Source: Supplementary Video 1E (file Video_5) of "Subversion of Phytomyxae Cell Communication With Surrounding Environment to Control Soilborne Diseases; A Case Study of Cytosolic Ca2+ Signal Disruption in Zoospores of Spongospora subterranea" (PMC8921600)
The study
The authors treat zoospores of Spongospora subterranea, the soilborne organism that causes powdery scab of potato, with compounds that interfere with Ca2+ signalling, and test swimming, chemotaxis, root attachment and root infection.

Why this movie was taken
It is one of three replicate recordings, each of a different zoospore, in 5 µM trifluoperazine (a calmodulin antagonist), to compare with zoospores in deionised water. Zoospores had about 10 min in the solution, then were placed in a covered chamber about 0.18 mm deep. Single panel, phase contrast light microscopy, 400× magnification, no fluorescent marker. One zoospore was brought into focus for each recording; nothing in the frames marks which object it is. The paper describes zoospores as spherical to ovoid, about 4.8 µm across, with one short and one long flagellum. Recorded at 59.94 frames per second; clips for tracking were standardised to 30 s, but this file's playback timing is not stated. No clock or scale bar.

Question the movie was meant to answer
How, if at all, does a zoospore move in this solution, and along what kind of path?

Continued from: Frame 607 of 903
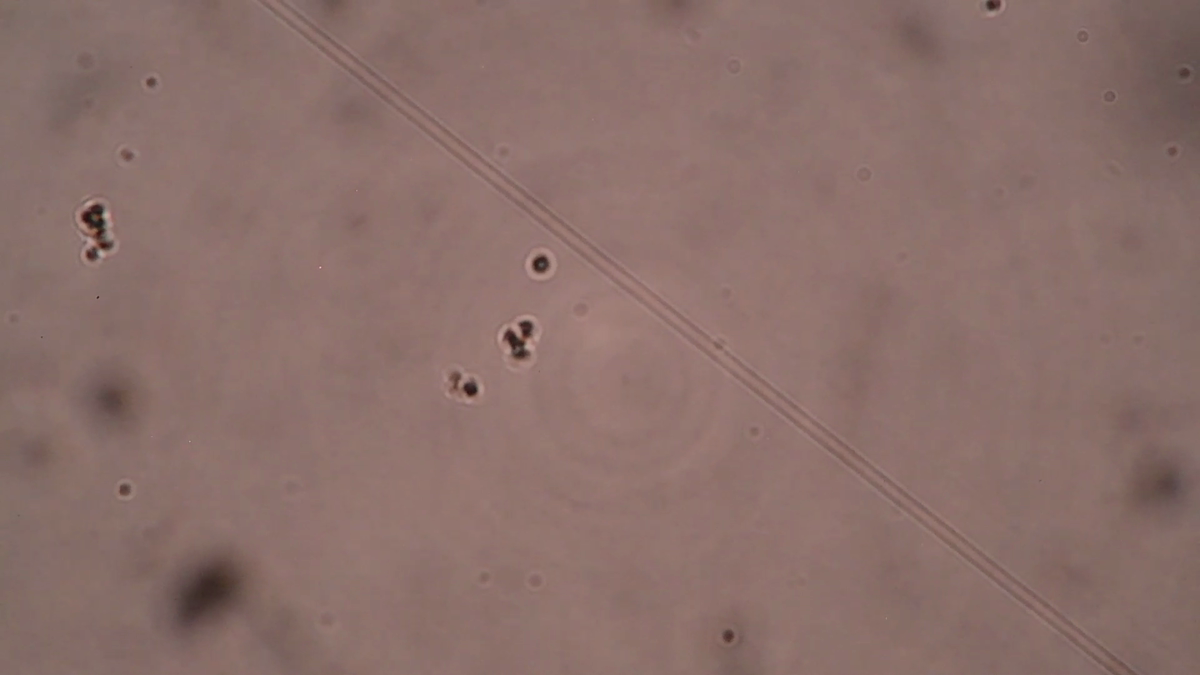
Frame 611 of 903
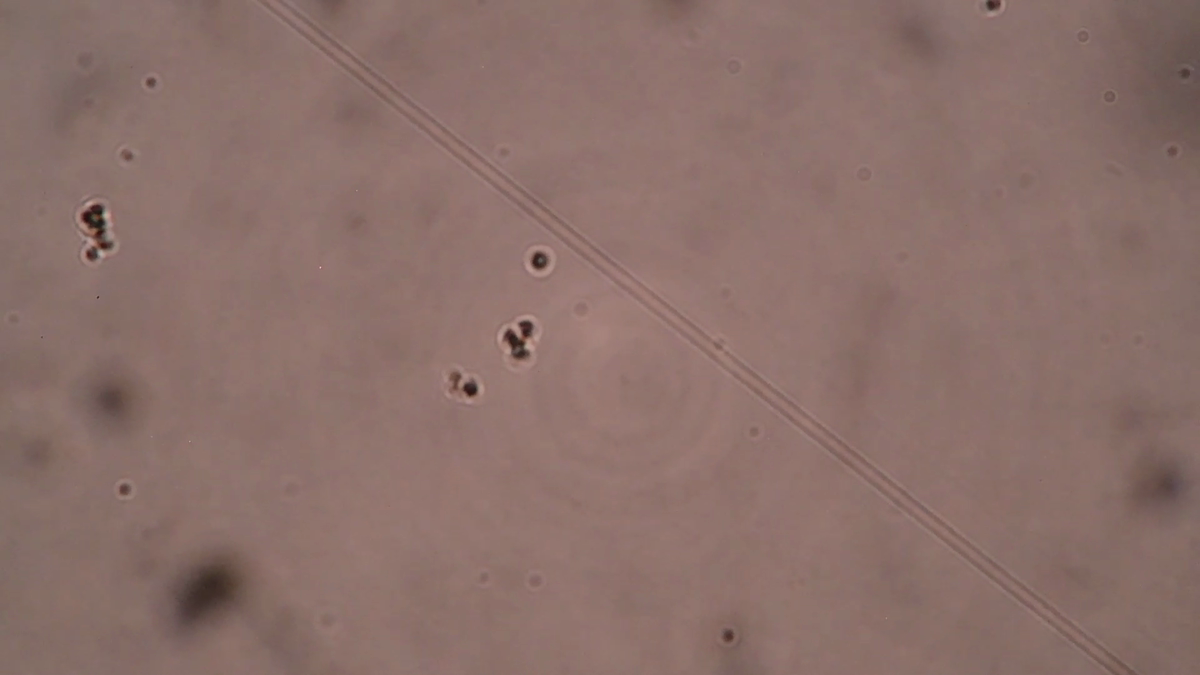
The zoospore's drive carries on without a long break, and the cell now moves away from the neighbouring cluster while edging closer to the double line. It hardly shifts at first, then covers about a fifth of its diameter by 611, turning back along the line against the direction of the last run, while the clusters stay fixed. If the 903 frames span the standardised 30 s, that is roughly 1 µm in 0.13 s, or about 7 µm/s. This is several times the thermal jitter expected of a body this size, and similar to the pace of the previous run.

The cell keeps its round outline and pale centre, so a change in thrust direction shows no obvious accompanying roll. It is near the middle of the patch it has visited, where a tether should be slack, so beating flagella probably supply the push. The step is too short to tell a true escape from another local excursion, and it adds nothing about calmodulin.

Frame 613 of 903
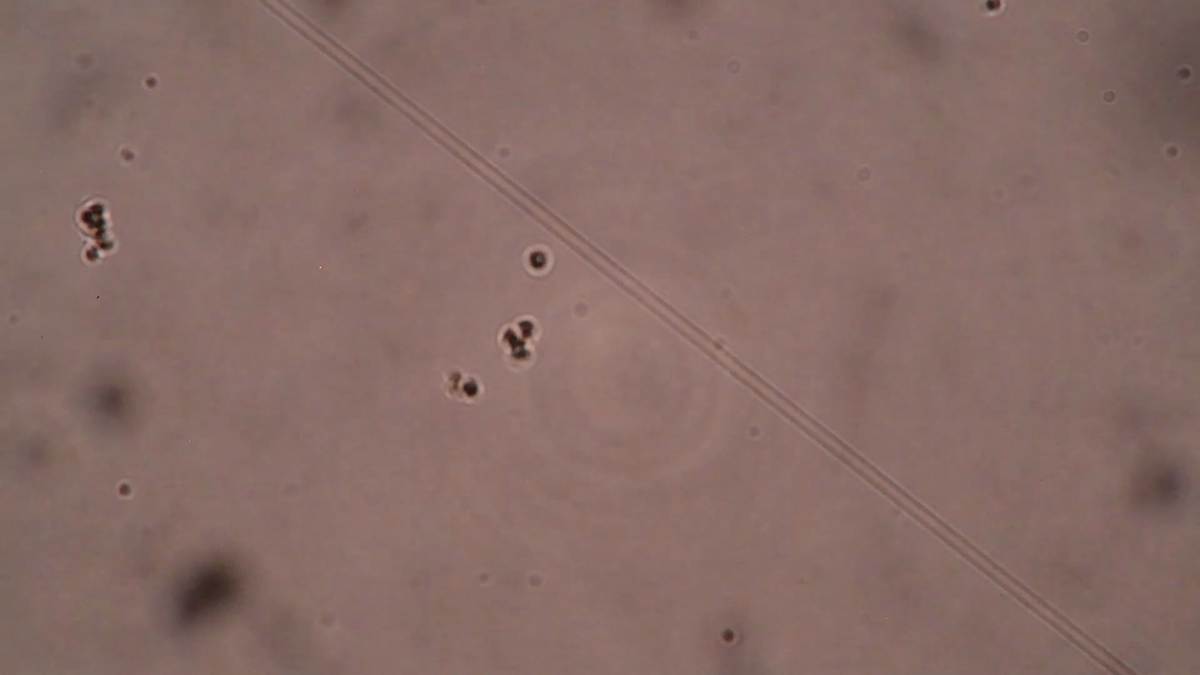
The zoospore makes only a small step here, about a tenth of its diameter by frame 613, but it seems to veer. It now slips mostly parallel to the double line and no longer closes on it, while the clusters stay fixed. The step is close to what can be measured over two frames.

If the file spans 30 s, this is roughly 0.5 µm in 0.07 s, a pace like that of the previous step. Thrust therefore probably continues while its direction turns, as expected if the flagella push unevenly and swing the cell off course. The cell is still near the middle of the patch it has visited, so a tether reaching its limit is a less likely cause of the turn. The body stays round with a pale centre, so it shows no clear roll. The turn hints at another local excursion, but neither escape nor a calmodulin effect can be judged yet.

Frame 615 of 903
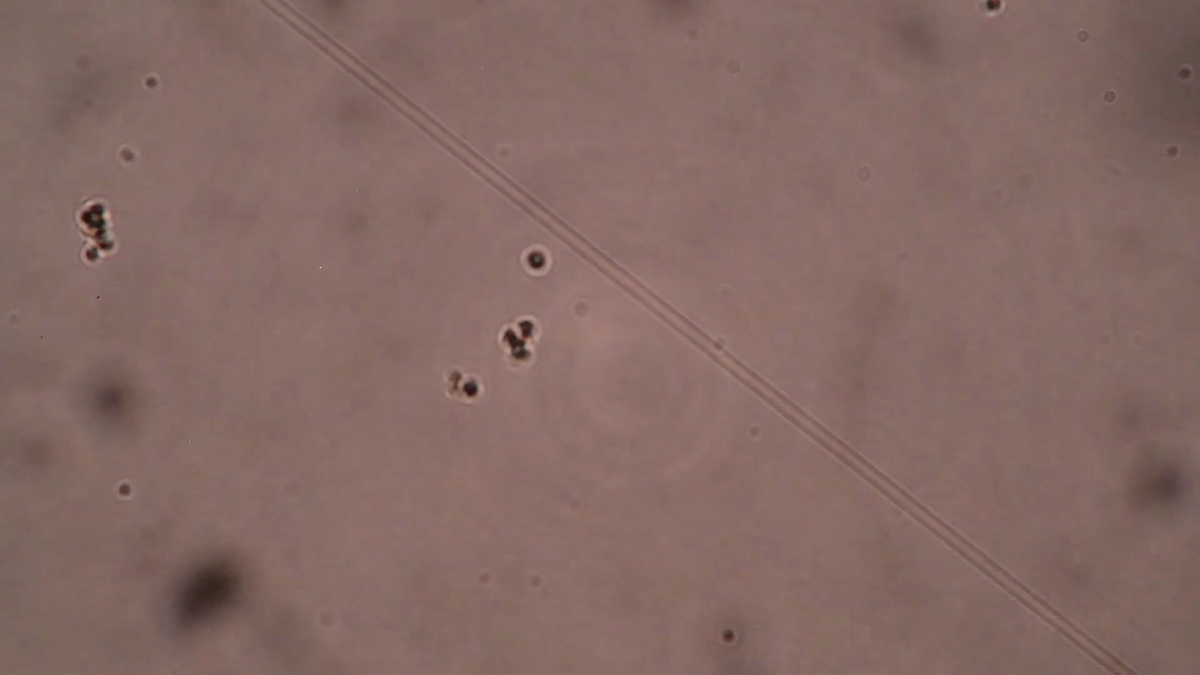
The zoospore keeps veering the same way, and its path now bends away from the double line. Between frames 613 and 615 it shifts a little under a tenth of its diameter while the clusters stay fixed. After a step away from the cluster (607 to 611) and one parallel to the line (611 to 613), this makes a third turn in the same sense. Each step is near the measurement limit, but together they suggest a tight curve narrower than the cell itself, more than a random wobble.

A steady turn like this would arise if the two flagella push unequally, so that torque rotates the heading while thrust continues. A cell swinging on a short tether would also trace a small arc. The body stays round with a pale centre, so no roll is evident. The bend makes an escape look less likely, though it does not implicate calmodulin.

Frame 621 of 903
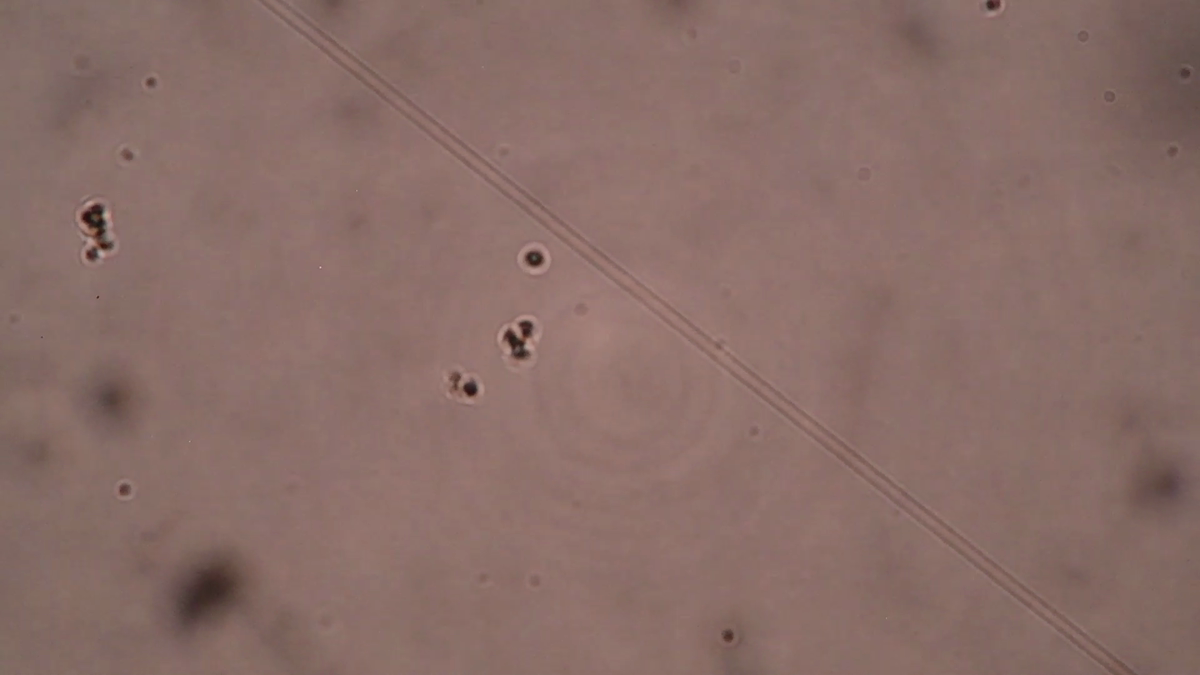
The zoospore stalls briefly and then moves off again, so its thrust still comes unevenly. It stays in place from frame 615 to about 619, then shifts by about a seventh of its diameter by 621, nearly parallel to the double line and slightly away from the neighbouring cluster, which stays fixed. If the file spans 30 s, that late step is roughly 0.7 µm in under 0.1 s, several times the expected thermal jitter.

Because a cell this small does not coast, the lull means that flagellar force dropped, was balanced, or pointed mostly along the viewing axis. The halt weakens the steady unequal-beating turn I proposed at frame 615, and stop-and-go beating fits better. The cell stalls near the middle of its patch, where a tether would not be expected to take up the load. The body goes only from round to slightly oval, so there is no clear roll. The step is still local, and a calmodulin effect remains untested here.

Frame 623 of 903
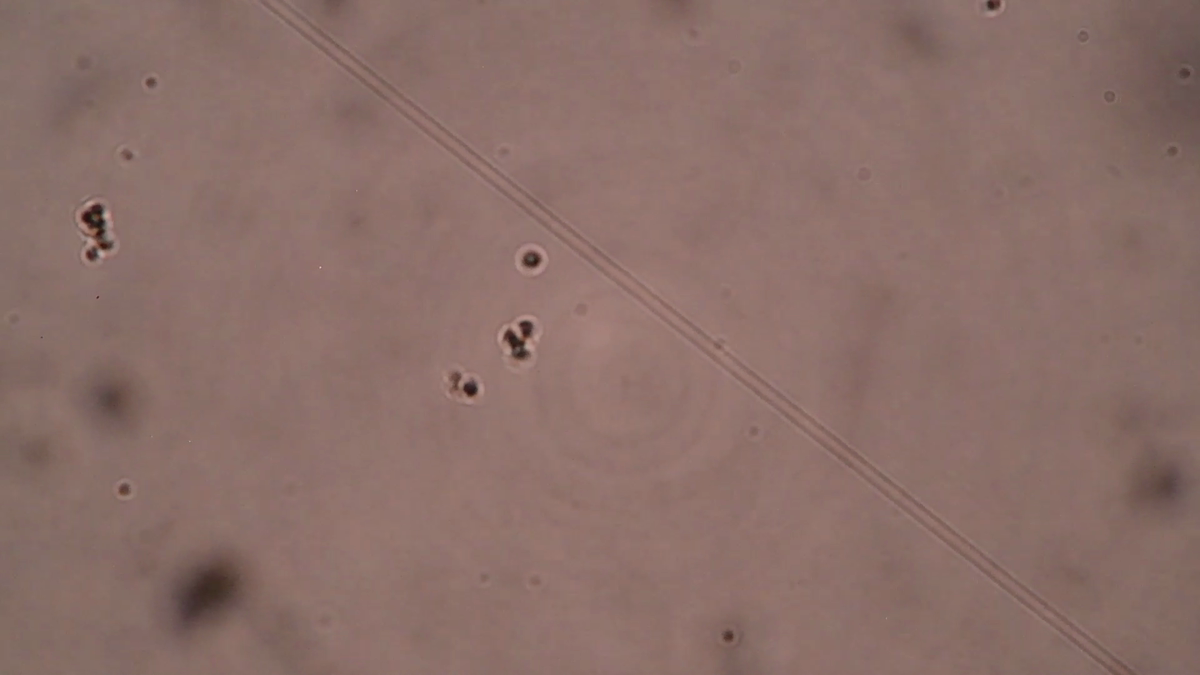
The zoospore's push continues after the lull and its heading swings again, now mainly away from the double line and slightly toward the neighbouring cluster. It covers nearly a fifth of its diameter in two frames while the cluster stays fixed. If the file spans 30 s, that is roughly 0.9 µm in 0.07 s, about 13 µm/s, quicker than the small steps before the stall and well above thermal jitter.

The turn has the same sense as the veering from 607 to 615. So the stall need not have ended the turn, and at frame 621 I probably discounted unequal flagellar beating too far: torque of steady sense with thrust that varies in strength fits both. A tether drawing the cell back would also curve the path this way.

The body looks slightly oval and its pale centre broader, perhaps the start of a roll, though motion blur could contribute. The move back from the line again favours a local loop over escape.

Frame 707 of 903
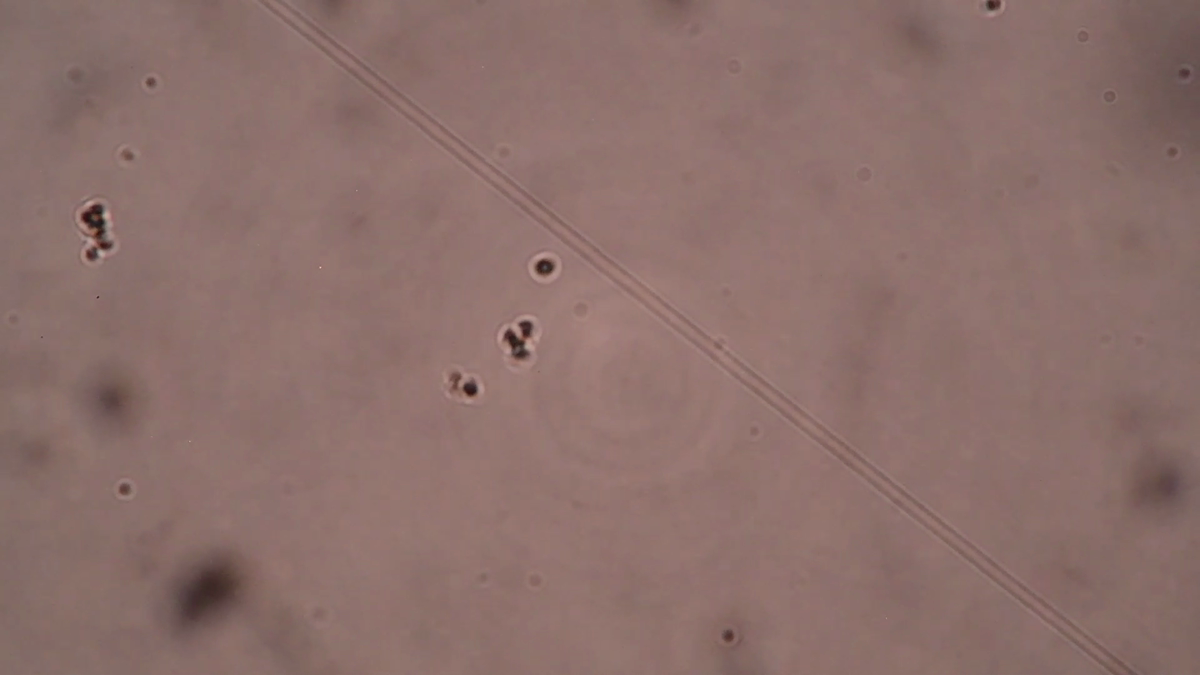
The zoospore is still driven but has not broken out: it loops tightly, then makes one larger run. It moves about 0.45 of its diameter mostly along the double line by frame 637, curls back by about 0.6 by 651 and keeps circling to about 663, turning the same way as before through more than a full turn. The looping then breaks up, and between 679 and 693 the cell runs about three-quarters of a diameter, first along the line and then toward it. It drops partly back from the line by 701 and recovers, ending about 0.8 of a diameter from its frame 623 position while the clusters stay fixed.

If the file spans 30 s, that run is over 3 µm in half a second, about eight times the expected thermal displacement, so flagellar force probably drove it. The steady-sense turn proposed at frame 623 holds through these loops, as unequal beating of the two flagella would give. It then fails, and the end of the run bends the other way, so the balance probably shifts.

The pale centre is smaller than at 623, consistent with some roll or tilt, though a small focus change could contribute. Poorly coordinated beating and a slack tether both remain possible, and calmodulin's role is still untested.

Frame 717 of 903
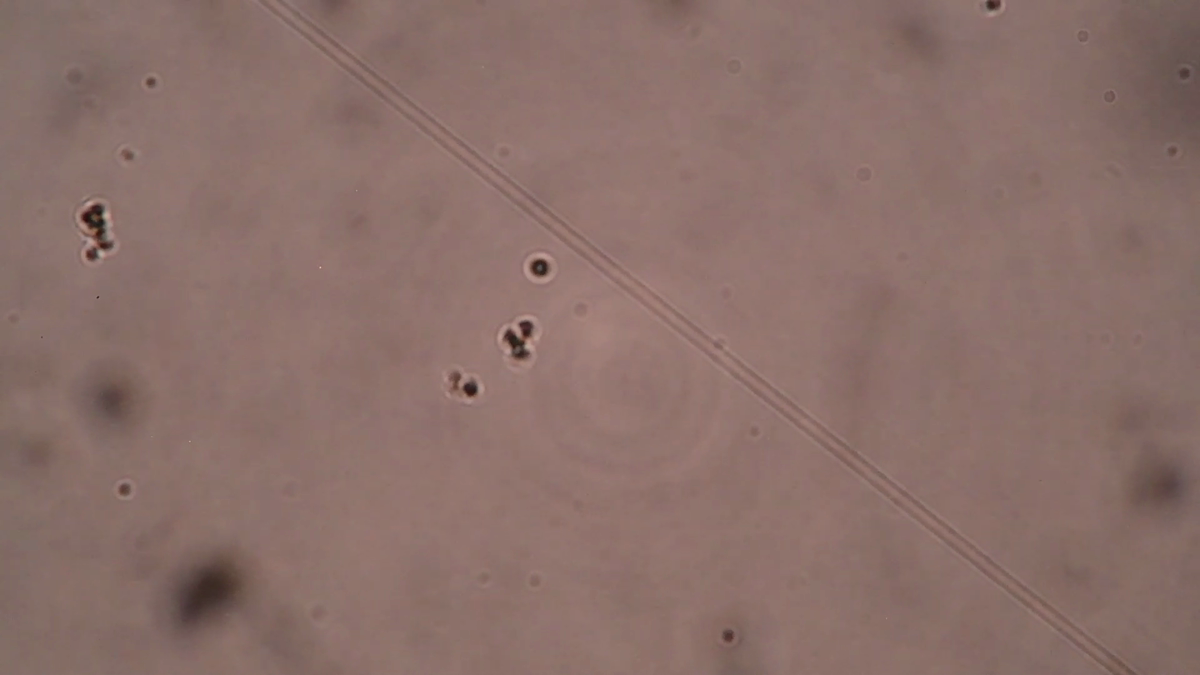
The zoospore's run toward the double line is over, and after a last nudge the cell starts back. It slips about 0.15 of its diameter closer to the line by frame 711, then reverses and moves roughly 0.4 of a diameter obliquely away from the line by 717, its steps growing toward the end, while the clusters stay fixed. If the file spans 30 s, that return is about 1.8 µm in 0.2 s, several times the expected thermal displacement, so a force is acting again.

The body is most oval, with its centre dim, at the turning point and becomes rounder with a clearer pale centre as it leaves, so the ovoid cell probably rolled or tilted as the push reversed. Beating flagella whose thrust turns with the body would explain both changes. A stretched tether pulling back should move fastest at first and then slow, whereas this return seems to gather speed, which weakly favours renewed beating. A tether released late cannot be excluded, and calmodulin's part remains unknown.

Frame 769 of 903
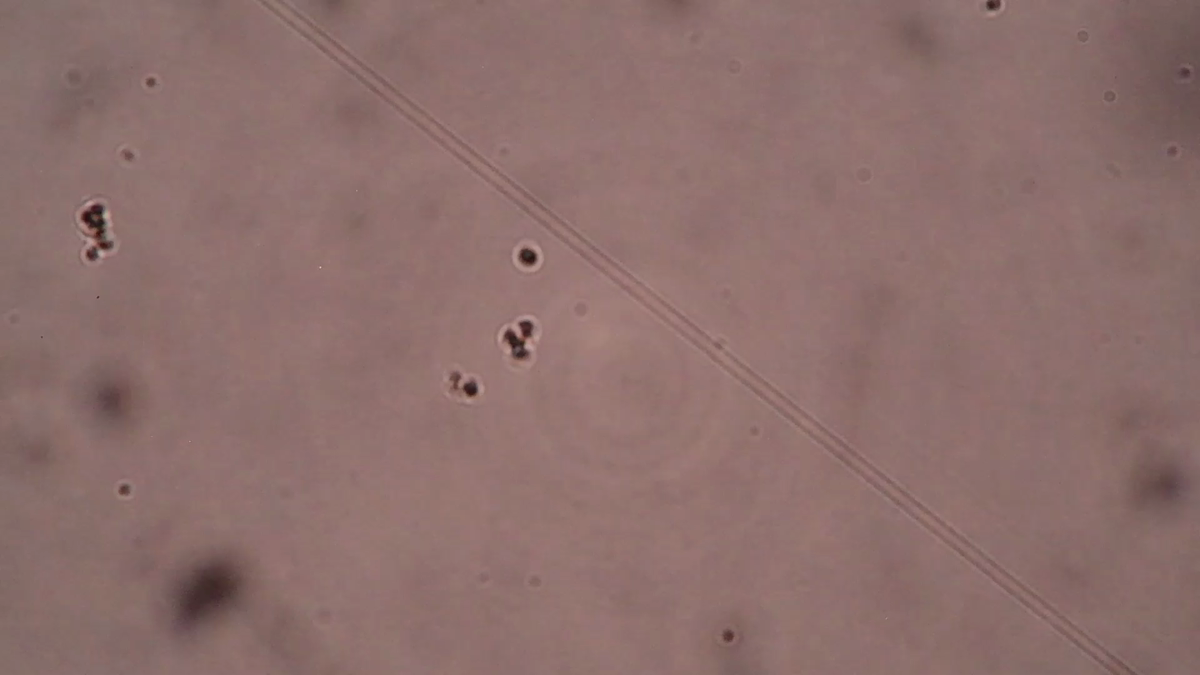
The zoospore follows through on the push that began after frame 711, and that push fades into a slow curve. It covers about 0.4 of its diameter by 725, reaches 0.8 by 743 in shrinking steps and nearly stops by 752. A small renewed step toward the double line follows by 760, then it holds. It ends about 0.9 of a diameter away, displaced along the line and little nearer to it, while the clusters stay fixed. If the file spans 30 s, that is about 4 µm in 1.7 s, several times thermal displacement.

The heading swings first away from the line, then along it and finally toward it, opposite in sense to the looping at 607–663. This is further evidence against a torque of fixed sense. Changing flagellar balance, or a cell that rolls over, could reverse the turn. The pale centre is lost by 743, consistent with a roll or a small height change. The slide fades as the cell reaches the edge of the patch it has visited, which would fit a tether drawing taut rather than one relaxing, though weakening thrust would look the same. Calmodulin's role remains unproven.

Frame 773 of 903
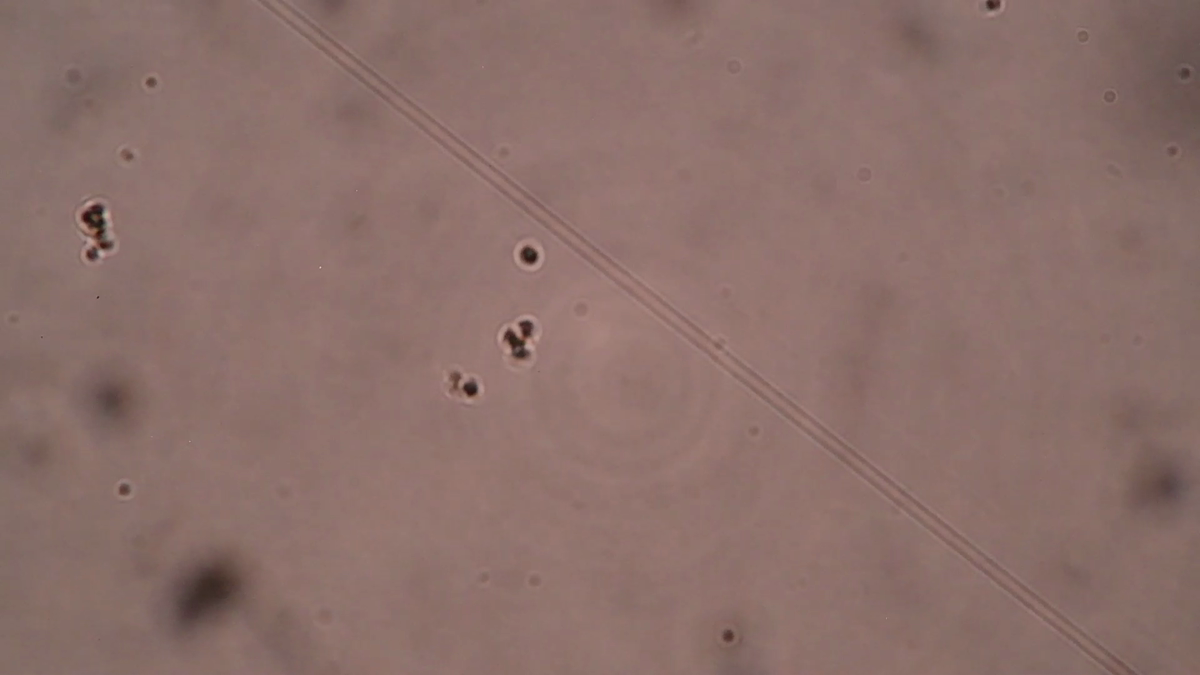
The zoospore makes only a slight move after its hold, nudging toward the double line and away from the neighbouring cluster. It shifts about a tenth of its diameter between frames 769 and 773, mostly after 771, while the cluster stays fixed. If the file spans 30 s, that is roughly 0.5 µm in 0.13 s, only about twice the expected thermal displacement and close to what can be measured, so this step alone does not show that the flagella are pushing.

Its direction does match the small renewed step at 752–760, so weak or intermittent thrust along the same heading is the likelier reading. The step follows the edge of the cell's patch rather than leading out of it, so it does not show whether a tether would have slack. The body stays compact and dark with no pale centre, so no new roll is evident. The interval is too short to show whether another run is starting, and it adds nothing about calmodulin.

